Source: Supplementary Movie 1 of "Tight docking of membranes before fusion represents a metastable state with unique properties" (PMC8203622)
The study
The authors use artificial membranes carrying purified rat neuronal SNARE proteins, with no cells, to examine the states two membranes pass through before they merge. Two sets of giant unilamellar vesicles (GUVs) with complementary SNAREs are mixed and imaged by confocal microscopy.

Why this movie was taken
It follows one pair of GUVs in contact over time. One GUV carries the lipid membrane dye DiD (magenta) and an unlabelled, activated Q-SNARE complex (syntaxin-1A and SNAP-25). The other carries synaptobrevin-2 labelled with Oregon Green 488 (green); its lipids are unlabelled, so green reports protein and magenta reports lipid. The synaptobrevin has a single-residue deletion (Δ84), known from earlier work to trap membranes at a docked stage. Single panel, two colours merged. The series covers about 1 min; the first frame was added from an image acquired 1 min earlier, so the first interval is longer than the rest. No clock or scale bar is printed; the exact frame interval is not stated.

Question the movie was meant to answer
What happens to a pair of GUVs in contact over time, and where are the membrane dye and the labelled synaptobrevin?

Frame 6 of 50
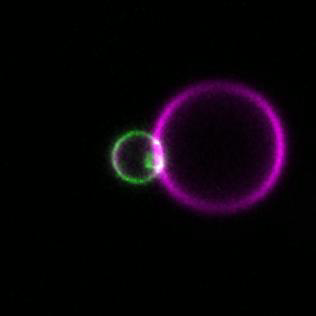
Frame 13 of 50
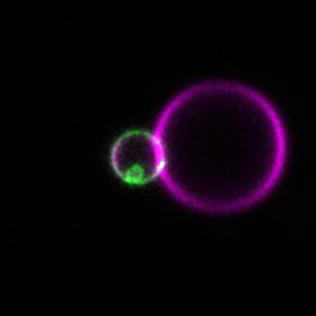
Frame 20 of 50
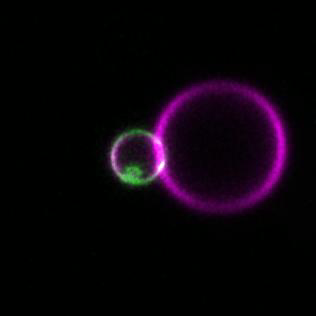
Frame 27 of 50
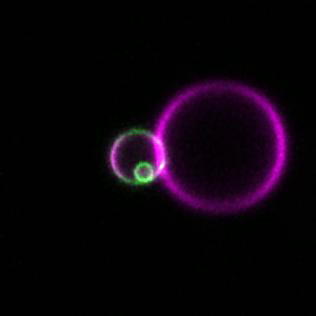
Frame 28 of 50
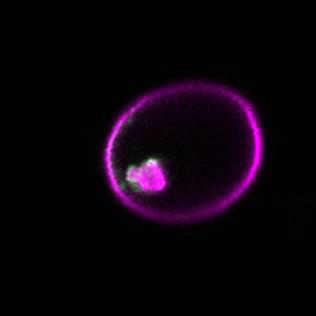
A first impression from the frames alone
Extended contact excludes synaptobrevin to its rim while DiD stays bright across it. Frames show a long contact with strong DiD throughout. Synaptobrevin is scarcer in the middle than on the small GUV's free wall and accumulates at the edges, apart from a brief partial return around frames 16-17. Established: SNARE complexes are bulky relative to a bilayer gap of a few nanometres. Inference: the membranes have pressed into an area-wide, tightly apposed state that sorts proteins out, with complexes stalled at the boundary. DiD does not dip in the patch, which favours two stacked bilayers over a wide single-bilayer hemifusion diaphragm. The same stacking would arise if adhesion after a point-like hemifusion, not SNARE zippering, drove the spread.

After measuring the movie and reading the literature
Fusion protein is pushed to the contact's edge
In one pair of artificial vesicles whose lipids had begun to mix, the labelled fusion protein was thinned in the middle of the contact and collected at its edges in most frames, while the lipid dye stayed about as bright as two stacked membranes would make it.

What this movie cannot test comes first: membrane spacing, where syntaxin sits, and whether SNARE zippering or adhesion after a local merger spread the contact. The evidence is one vesicle pair in one optical plane.

Within that limit, the first reader's pattern is real. One vesicle carries lipid dye, the other labelled synaptobrevin, and they stay in contact until fusing at frame 28. In frame 1 the protein is enriched in the contact, 1.68 times the free wall. In frames 8-27 the centre has a median of 0.72. It is below the free wall in 17 of 20 frames and below both rims in 19 of 20. The lower rim is strong, 1.92, from frame 12 onward. The upper is modest, 1.23, and exceeds 1.1 in 14 of 20 frames. When a wandering inner vesicle is out of the way, the pattern holds in 7 of 7 frames. Against a fixed exclusion zone, the centre refilled in frames 15-17 as the lower cluster moved inward. A compression control stayed flat.

The dye speaks to structure. The contact is about 1.48 times as bright as the dyed vesicle's opposite wall, with no dip. A model with the same blur and clipping gives 1.48-1.63 for two stacked walls, about 0.5 for a full diaphragm, and a visible dip even for a diaphragm three pixels wide. Calibration is imperfect: frame 1 is off by about 0.1, and clipping depresses late values. Two bilayers across most of the contact is still the best reading, about 75%. Dye on the small vesicle from frame 6 and the authors' own label, hemifusion, imply a merger site we cannot see.

Little of the principle is new. The paper says tight contacts lose protein, places SNARE complexes at the rim, and draws that layout for hemifusion in Fig. 4h. Cryo-tomography of reconstituted junctions shows clusters becoming rings as membranes approach. What remains is a measured live example: a pair labelled hemifused also meets the paper's depletion criterion for tight docking. Movie 2 shows mild depletion without a clear rim, so the bright edge is seen in one of two events.

Whether lipid mixing preceded clearing is unsettled. Frame 6 hints at it, but clearing had already begun and the preceding 96 s is missing. Labelled syntaxin, unclipped dye and z-stacks through the transition would decide.

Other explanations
1. Wide protein-free hemifusion diaphragm, about 5%. It fits the green loss and the lipid mixing. Against: it predicts a DiD ratio of 0.5-0.7; observed 1.42-1.54, and even a 3 px central diaphragm should dip to 1.25. Pixel size is inferred from the scale bar, about 0.09 micrometre, so roughly 0.3 micrometre. A smaller, off-plane or edge diaphragm is not excluded.

2. Dimming of the green dye, not loss of protein (energy transfer to DiD, or an effect of assembly), about 10% as the main cause. For: overall green on the free wall falls as DiD arrives, though bleaching would do the same. Against: centre recovers to 1.43 in frame 16 under unchanged DiD, and rims under similar DiD stay bright.

3. Focus or tilt, about 10% as main cause; more plausible for the frame 15-17 return than for the whole pattern. DiD patch width looks steady (a check picture), which argues against a large shift. No z-stack, so untested.

4. Image compression or clipping: rejected for green (a check control).

5. Inner green vesicle making the lower rim: contributes near frames 6-11 and 27; not in frames 20-26 (7 of 7 keep the pattern).

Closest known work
Nearest: PMC8203622 (source, opened). Same system; states protein loss at tight contacts, rim SNAREs, and draws that arrangement for hemifusion too (Fig. 4h). Left as new: the arrangement seen and measured in one live hemifused GUV pair, with DiD showing two walls rather than a wide diaphragm.

PMC7711843 (Ginger 2020, passages opened): cryo-ET of SUV-GUV junctions; clustered densities at larger spacing, rings at smaller, attributed to steric exclusion. Same principle; nanometre scale, static, with synaptotagmin and complexin.

PMC5986196 (Yavuz 2018, passages opened): Δ84 tightly docked liposomes persist after SNARE disassembly; no rim pattern in passages read.

PMC5374201 (GUV hemifusion with myricetin, 2017, passages opened): hemifusion argued not to widen into a diaphragm; no rim sorting in passages read.

PMC2715897 (SNARE adhesion model, passages opened): patches filled with complexes and depleted at the boundary during fast growth, opposite to this pattern.

Nikolaus 2010 (PMC2849057): not openable, known only by citation; its large protein-free diaphragms are not supported here by DiD.

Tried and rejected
Wide diaphragm (forward model). Compression or clipping as source of the green pattern. Lower rim due only to the inner vesicle (frames 20-26 keep it). Rim maxima from sliding windows replaced by fixed windows after they hit the search limit. Bright rim as a general feature of tight docking (not clear in Movie 2). Frames 1-5 as a time series (copies). Late small-wall DiD of 0.72 exceeds the 0.5 expected from sharing outer leaflets alone; with unknown display scale this was not used to claim inner-leaflet transfer.

